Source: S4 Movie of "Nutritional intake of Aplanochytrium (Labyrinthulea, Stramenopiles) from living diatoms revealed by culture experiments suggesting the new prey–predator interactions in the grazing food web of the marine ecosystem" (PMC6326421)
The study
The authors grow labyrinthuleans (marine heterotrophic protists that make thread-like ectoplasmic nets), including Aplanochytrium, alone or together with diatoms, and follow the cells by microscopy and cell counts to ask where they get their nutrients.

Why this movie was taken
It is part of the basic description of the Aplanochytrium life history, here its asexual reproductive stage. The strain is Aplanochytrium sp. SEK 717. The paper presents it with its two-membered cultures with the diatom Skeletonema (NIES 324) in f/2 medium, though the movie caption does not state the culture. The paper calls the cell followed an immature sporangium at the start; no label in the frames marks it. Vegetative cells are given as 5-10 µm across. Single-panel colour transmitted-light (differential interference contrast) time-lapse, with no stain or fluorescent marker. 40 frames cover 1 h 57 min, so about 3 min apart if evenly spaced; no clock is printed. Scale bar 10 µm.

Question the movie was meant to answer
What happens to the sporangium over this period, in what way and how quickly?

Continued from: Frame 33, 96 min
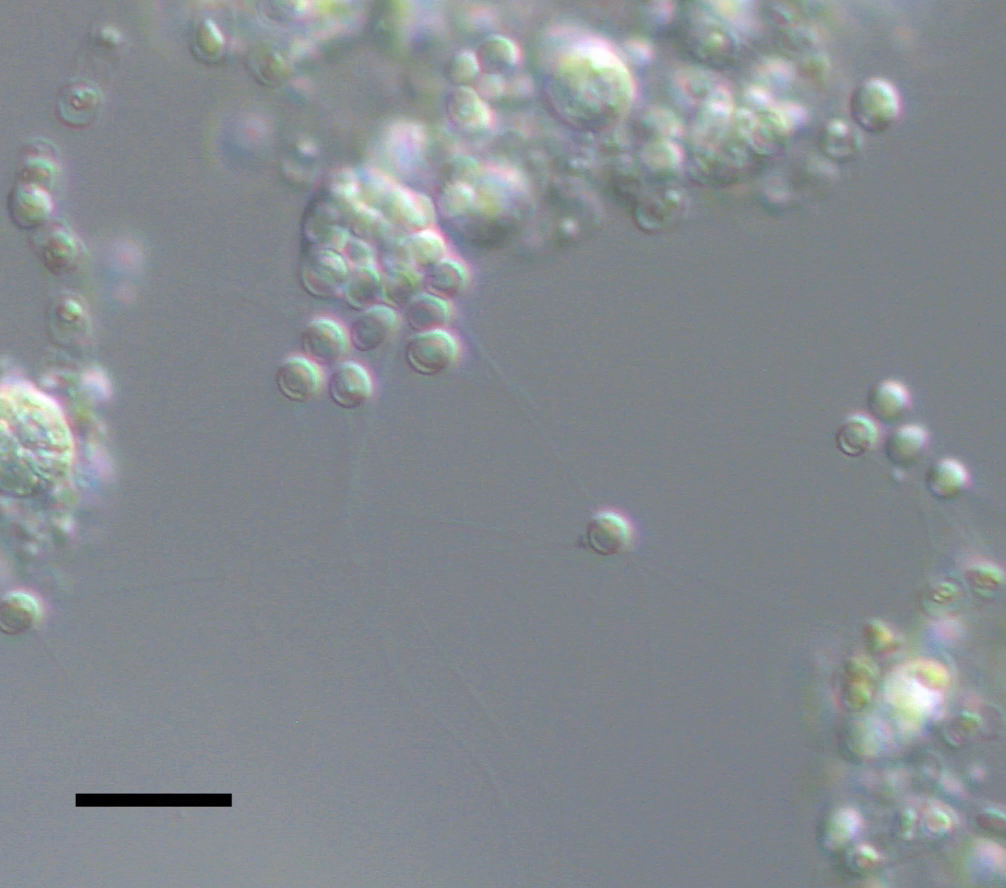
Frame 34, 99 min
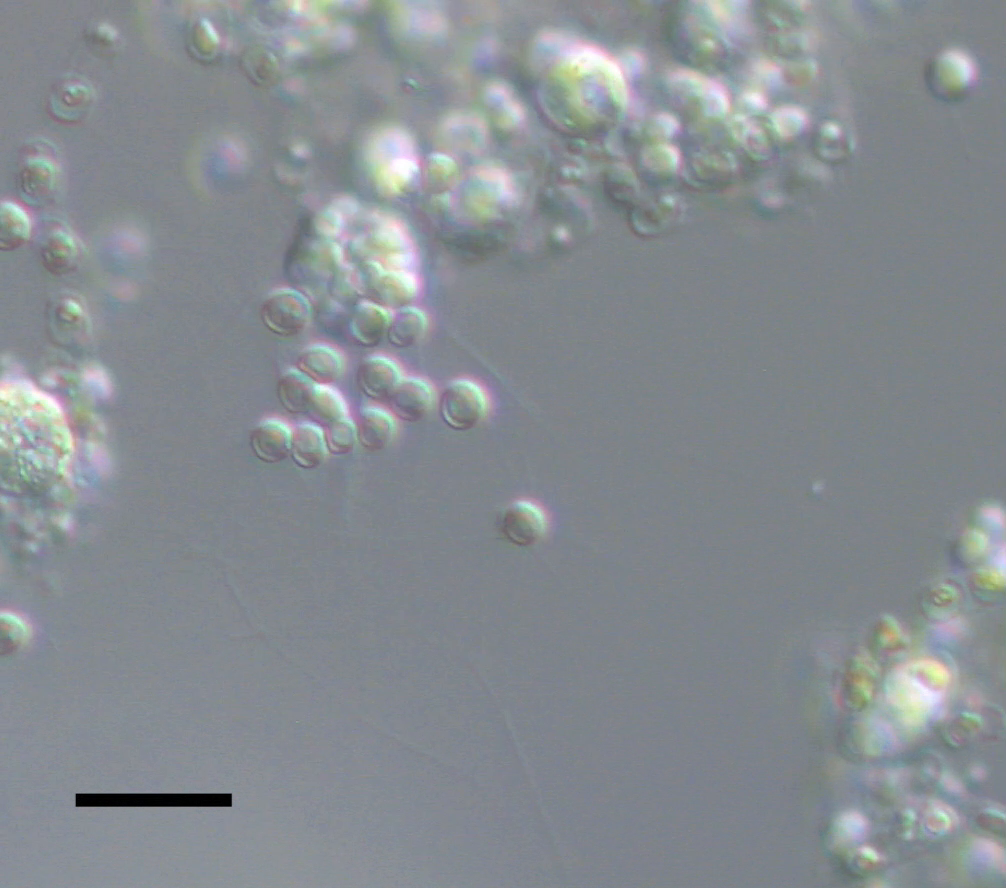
The sporangium keeps its rounded form as the crowd beside it grows: about eleven cells now lie clear of it, against six or seven at 96 min, and two more overlap its lower edge. It does not shrink as loss of that many cells should make it, and cells still come from the cluster behind it. Most of the newcomers are therefore probably passing cells, although I cannot follow each one and some could be spores. Gaps now show among the units inside, which could mean that they are rounding up.

The free cells spread as loose chains and pairs, with one about 3 µm across diverging from the rest. They probably glide along, or are drawn by, ectoplasmic net, since threads extend ahead over bare ground. The front cells advance about 4 µm (1.3 µm/min), partly because the sporangium itself shifts about 2 µm the same way. They range from about 2 to 3 µm, though overlap and tilt affect this.

The lone free cell, stalled earlier, moves toward the others' side at about 1.8 µm/min. The distant group reaches the golden-brown bodies at nearly 3 µm/min, blurring as it arrives.

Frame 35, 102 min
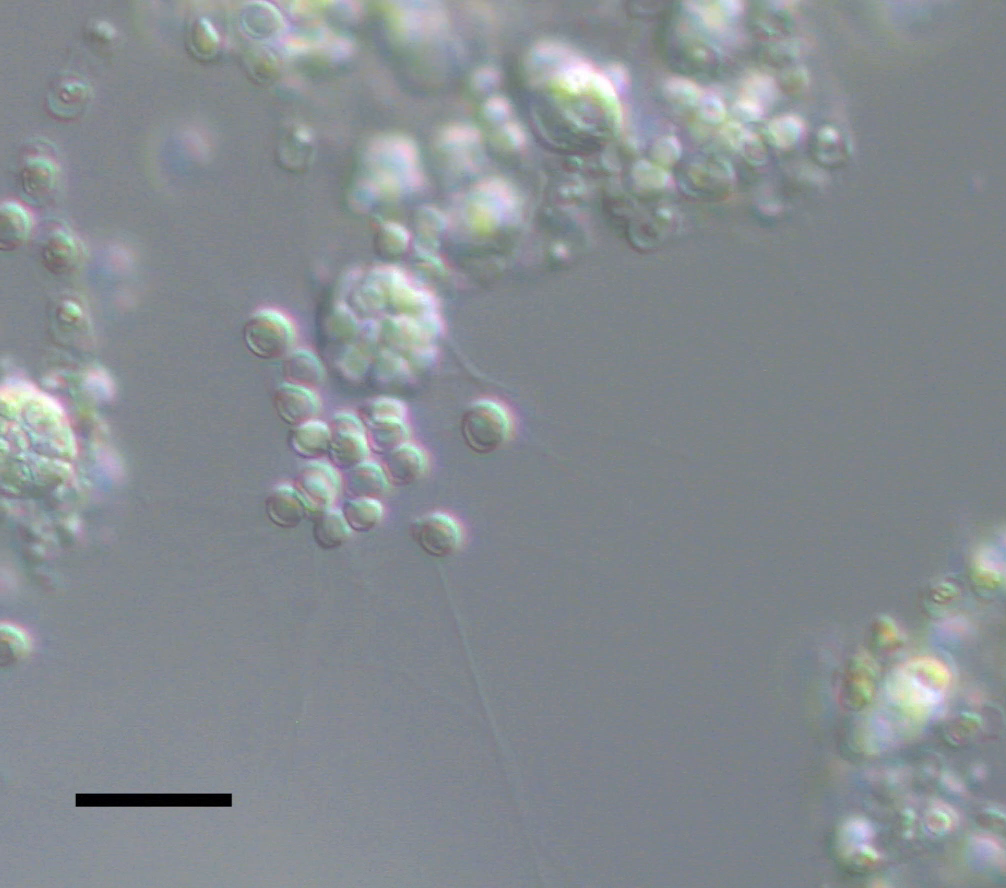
The sporangium is still packed, and it is now being pulled out of the upper cluster together with the free cells beside it. Its body moves about 5 µm (1.7 µm/min) while the cluster behind it shifts far less. The leading cells advance at about the same speed, so much of their progress is shared traction rather than independent crawling. A distinct thread from its side suggests ectoplasmic net under tension.

About 14-15 cells now lie outside. The body, clear of overlapping cells for a moment, is a rounded ball about 8 by 8.5 µm, packed with at least a dozen units of about 2 µm. So it has not emptied, and its units are finer than the 3 µm units of early cleavage, a trend that focus alone does not easily explain. Two or three cells sit between it and the cluster, probably the next followers.

The lone cell joins the front at about 1.8 µm/min and now sits at one end of a long thread that runs out of the field, across its path rather than behind it. The furrow in the large left-margin cell persists, supporting cleavage there.

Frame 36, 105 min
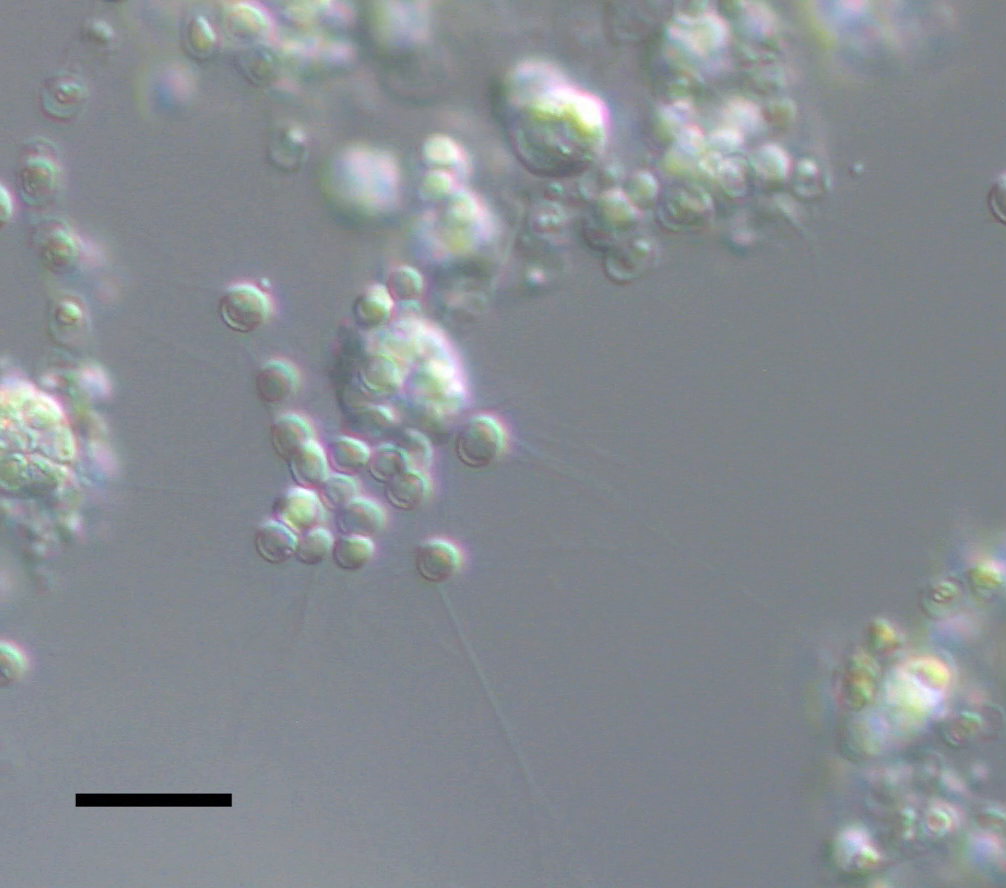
The sporangium keeps its smooth rim and many units, and free cells again move across it from the cluster. One in sharp focus lies over its middle, two sit on its rear edge and more follow behind. A clearer pocket lies inside the rim on one side; the units may be loosening there, or some space may have been vacated. About 14 cells lie on the open-ground side, besides the two more separate ones, so their number has hardly changed.

The sporangium advances about 3 µm, against roughly 1.5-2.5 µm for the leading cells, so it is catching up with them. The cluster follows by 1-2 µm, still consistent with net traction. But one cell heads about 2 µm the opposite way, opening a gap to its neighbour. That favours individual gliding on top of the shared pull. The lone cell turns and moves along its long thread at about 0.6 µm/min, and threads fan from the larger cell now touching the sporangium.

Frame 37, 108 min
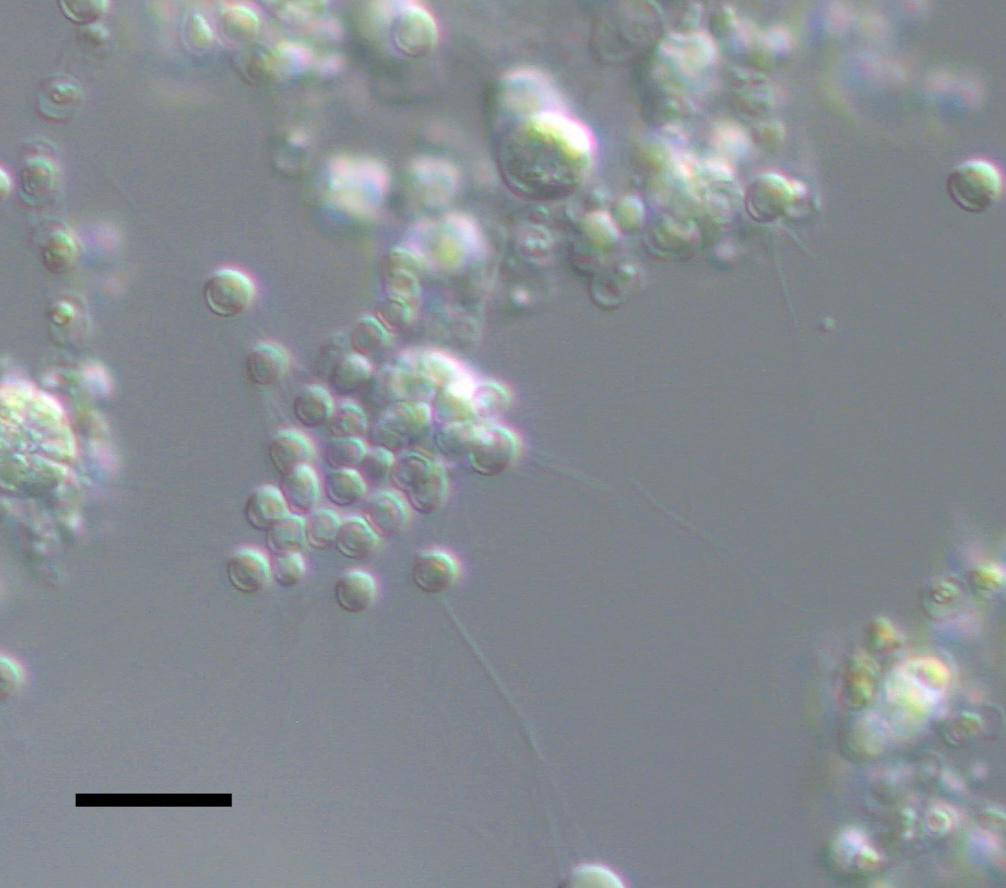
A file of free cells now streams past the sporangium from the cluster and partly covers it. At least five cells run in line from the neighbouring body to the sporangium's flank, where only two or three sat at 105 min, and continue into the group on open ground. About 18 cells lie there now, against 14, an increase this stream could supply. The sporangium's rim is hidden and its visible mass looks smaller and irregular, but overlapping cells account for much of that; I see no tear or empty shell. Another cell protrudes beside the one carrying the threads, either arriving from beneath or leaving the sporangium.

The free cells fan out: front cells advance about 2.5 µm, while the two separate cells move about 1.4 µm the other way. This favours individual gliding over one shared pull.

The lone cell edges forward along its thread by about 0.7 µm. A bright, rounded body, a cell or a diatom, enters the field where the thread forks at its far end, so the net probably links them.

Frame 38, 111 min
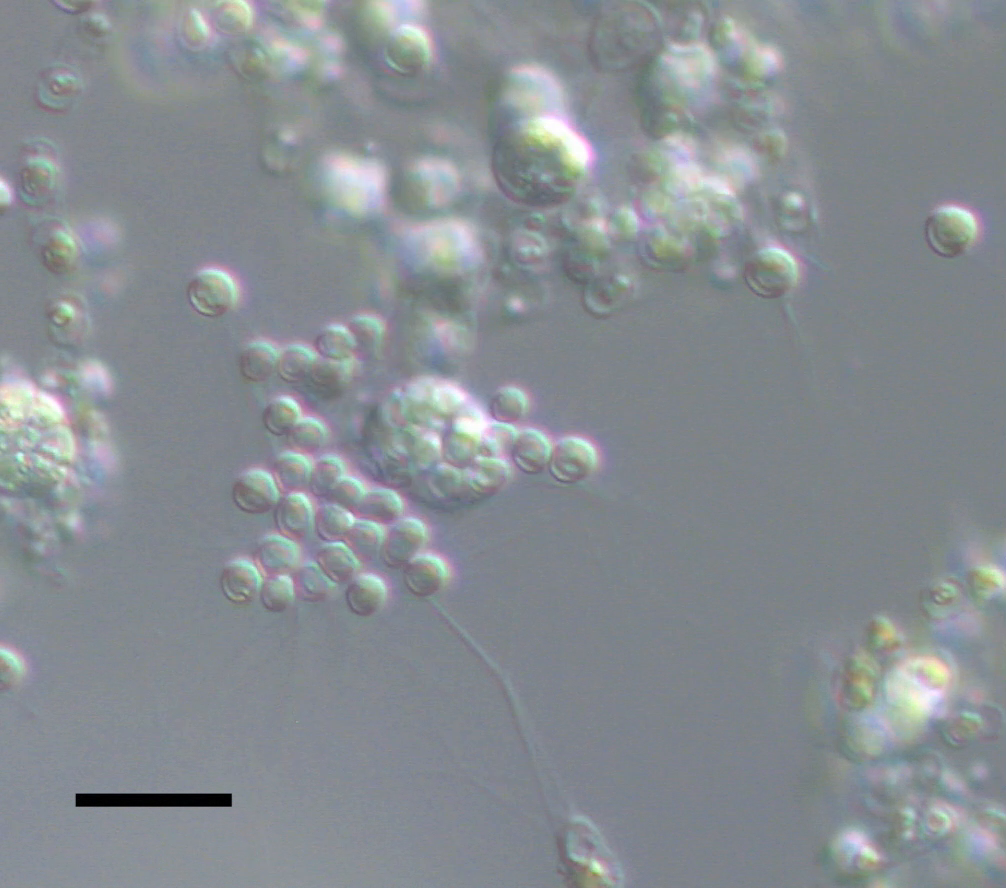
The sporangium is intact: a nearly round body about 9 µm across shows a smooth lower margin around at least fifteen units of about 1.7-2 µm. Its size is as large as at the start although more than 20 cells now lie around it, so most of those cannot have come out of it. The units are finer than before, so cleavage has probably continued.

The free cells stand apart on separate routes. The file seen beside the sporangium at 108 min has swung away from the cluster and joined the crowd on that flank. On the opposite side, the threaded cell leads away by about 5 µm (1.7 µm/min) with others in file behind, probably following a shared net track.

The ectoplasmic net probably draws in prey. The lone cell's thread widens into a sheath over the tip of a tapered, pigmented body, probably a diatom. The cell itself moves less than 1 µm, while the body appears about 3 µm farther into the field, if it is the rounded one at 108 min. That favours towing of the body, though a focus change could add to the shift.

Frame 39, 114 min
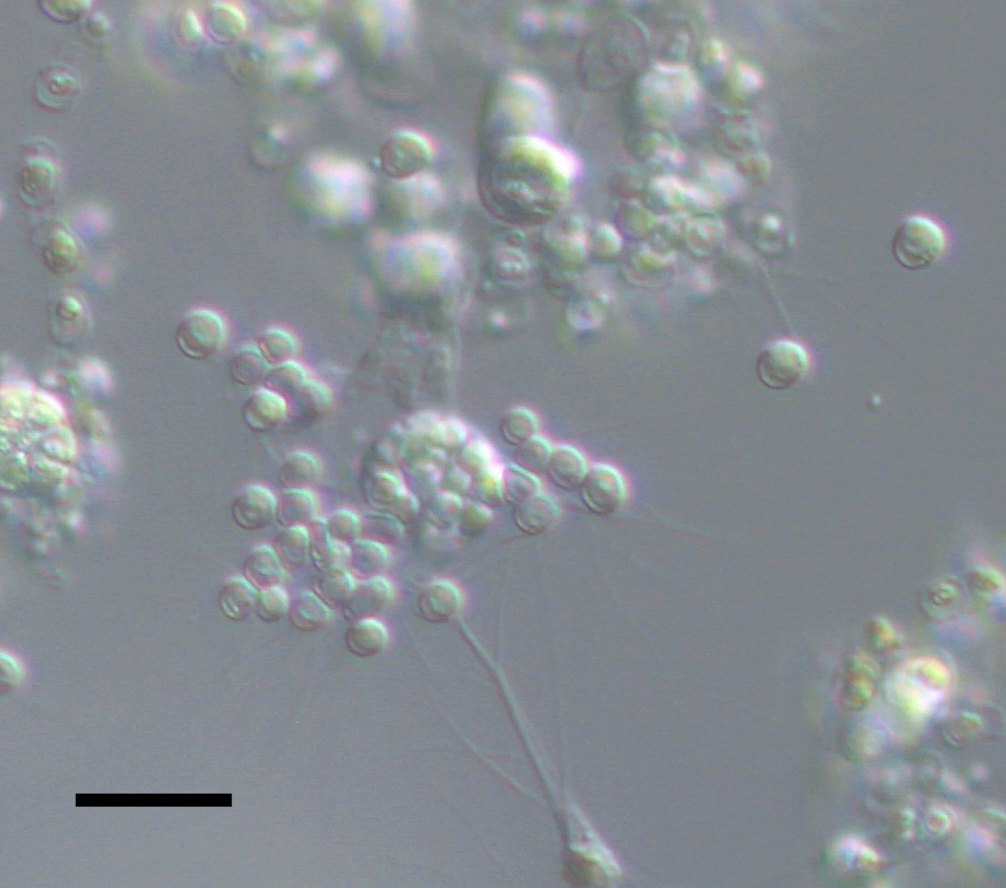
The sporangium is still closed as far as I can see, about 9 µm across, and filled with many units near 1.7 µm, finer than ever. Two more cells appear against the side where the threaded cell leads, one angular as if squeezed, making about six there rather than four. They could be spores leaving or cells emerging from beneath; no gap in the rim decides it. The leader advances about 0.9 µm/min, and threads fan from this group over bare ground. In all about 29 cells surround the sporangium, whose undiminished size shows that most of them came from elsewhere.

The sporangium also moves about 2.5 µm away from the cluster, exposing a wrinkled, translucent sheet behind it. This could be stretched net or discarded wall; the frames cannot decide.

The lone cell's thread shortens from about 16 to 13.5 µm, largely as the cell advances. The sheath still covers the probable diatom's tip, where other threads now converge. Such contact could support feeding or towing, but no transfer is visible. Another free cell moves about 6 µm along the line of the thread that preceded it, supporting net-guided gliding.

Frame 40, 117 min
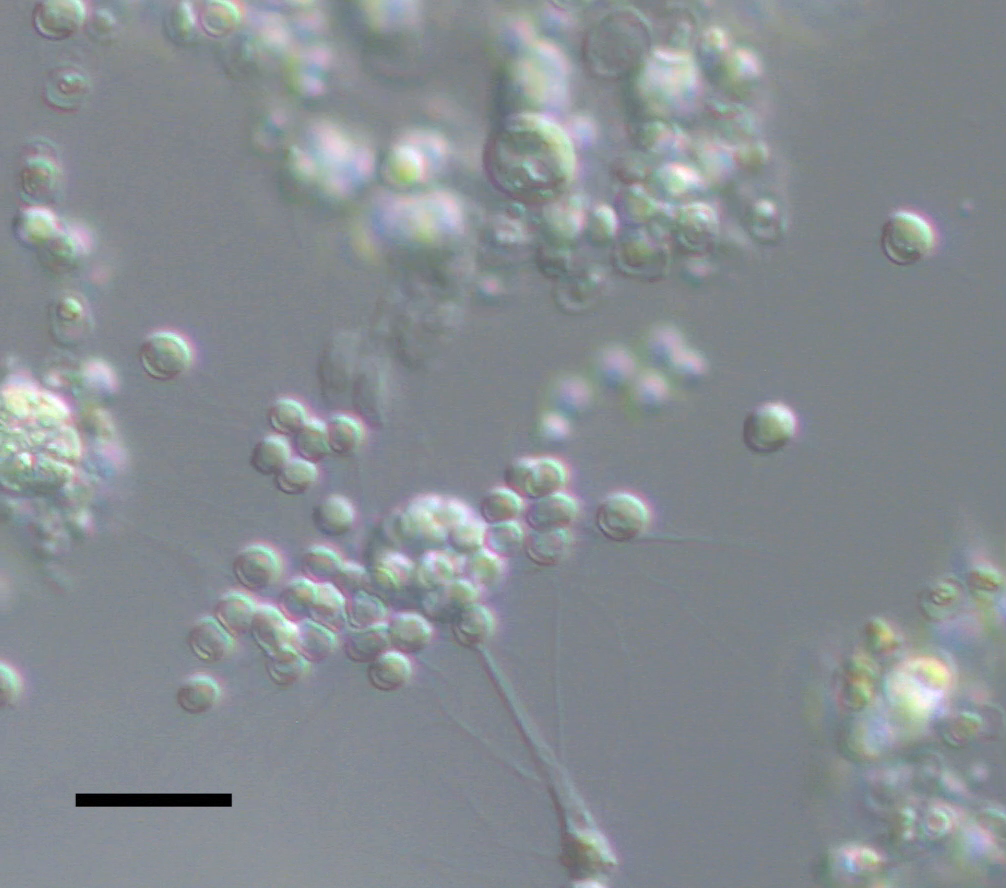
The sporangium ends the movie still holding a packed mass about 8 µm across, and whether it has begun to open is undecided. Its rear contour stays rounded, but its front is scalloped and no smooth envelope is traceable there; overlapping cells could do this, as they did before, or dispersal may be starting. About 30 cells surround it, hardly more than at 114 min, with about seven beside the threaded leader. A blurred chain of five or six cells now spans the bare ground from near the cluster toward that group; they are probably new arrivals at another height.

The sporangium moves about 5 µm (1.6 µm/min), twice the previous step, as the wrinkled sheet comes free of it and stays behind in loose folds. This weakens stretched net and favours shed wall or slack net residue; losing a tether could explain the faster move.

Five neighbouring cells shift 4-5 µm in formation, consistent with shared traction, while a larger one leaves the other way. The lone cell's thread shortens by 2 µm as the probable diatom shifts about 1 µm closer, hinting at towing.

Overall, the sporangium's contents divide into ever finer units within a body that hardly changes size, while cells from the cluster stream past it; release is not established.

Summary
Aplanochytrium here divides a rounded sporangium into many small units while free cells stream around it. The sporangium, about 8-9 µm across, has coarse contents at 0 min. These resolve into angular units of about 3 µm by 15-30 min, rounded units of about 2 µm by 60-75 min, and units of about 1.7 µm by 114 min. This is probably progressive cleavage, though nuclei are invisible and focus affects the texture. The large cell at the left margin gains a furrow by 93 min that lasts to the end, so a second sporangium probably cleaves too. From 81 min cells of 2.5-3 µm appear on the open ground beside the first sporangium, about 14 by 102-105 min and about 30 by 117 min. Many arrive in files from the cluster, over or around it. From about 75 min the sporangium itself moves, roughly 27 µm in all. At 117 min it still holds a packed mass.

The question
The sporangium matures by repeated subdivision over nearly 2 h, assuming evenly spaced frames; compare 0, 30, 60, 102 and 114 min. Release is not established. The cells outside at 114 min would amount to well over half its original volume, yet it still measures about 9 µm, so most must have come from elsewhere. The apparent opening at 90 min is explained by cells crossing it: compare 87, 90 and 93 min. A few spores may have left, especially after 111 min, and the scalloped front at 117 min could be the start of dispersal. The final spore number, the way the wall opens and the time of release are not shown.

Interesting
1. Free cells use a route across the sporangium both early (21-45 min) and late (75-111 min), and the sporangium then moves with them while the golden-brown bodies stay put. Shared net traction may carry an unopened sporangium to new ground. Movement is certain; traction is likely. Cutting threads by laser, or inhibiting actin, should slow it; labelling one sporangium would separate its spores from passers-by.

2. The thread between one cell and a pigmented body, probably a diatom, shortens from about 16 to 11.5 µm between 111 and 117 min and widens into a sheath over the body's tip. The body also comes closer. In another movie of the study, a similar strand precedes the slow gathering of paired, probable diatom cells into an aggregate, so towing is plausible; feeding is speculative. Labelled diatom carbon, followed by single-cell isotope imaging, would test transfer; bead-tracking would test pulling.

3. A wrinkled, translucent sheet appears behind the sporangium at 114 min and is left in folds by 117 min. It may be shed wall or slack net. Confidence is low. Wall-specific lectin and membrane dyes, with image stacks through depth, would distinguish these and locate any opening.

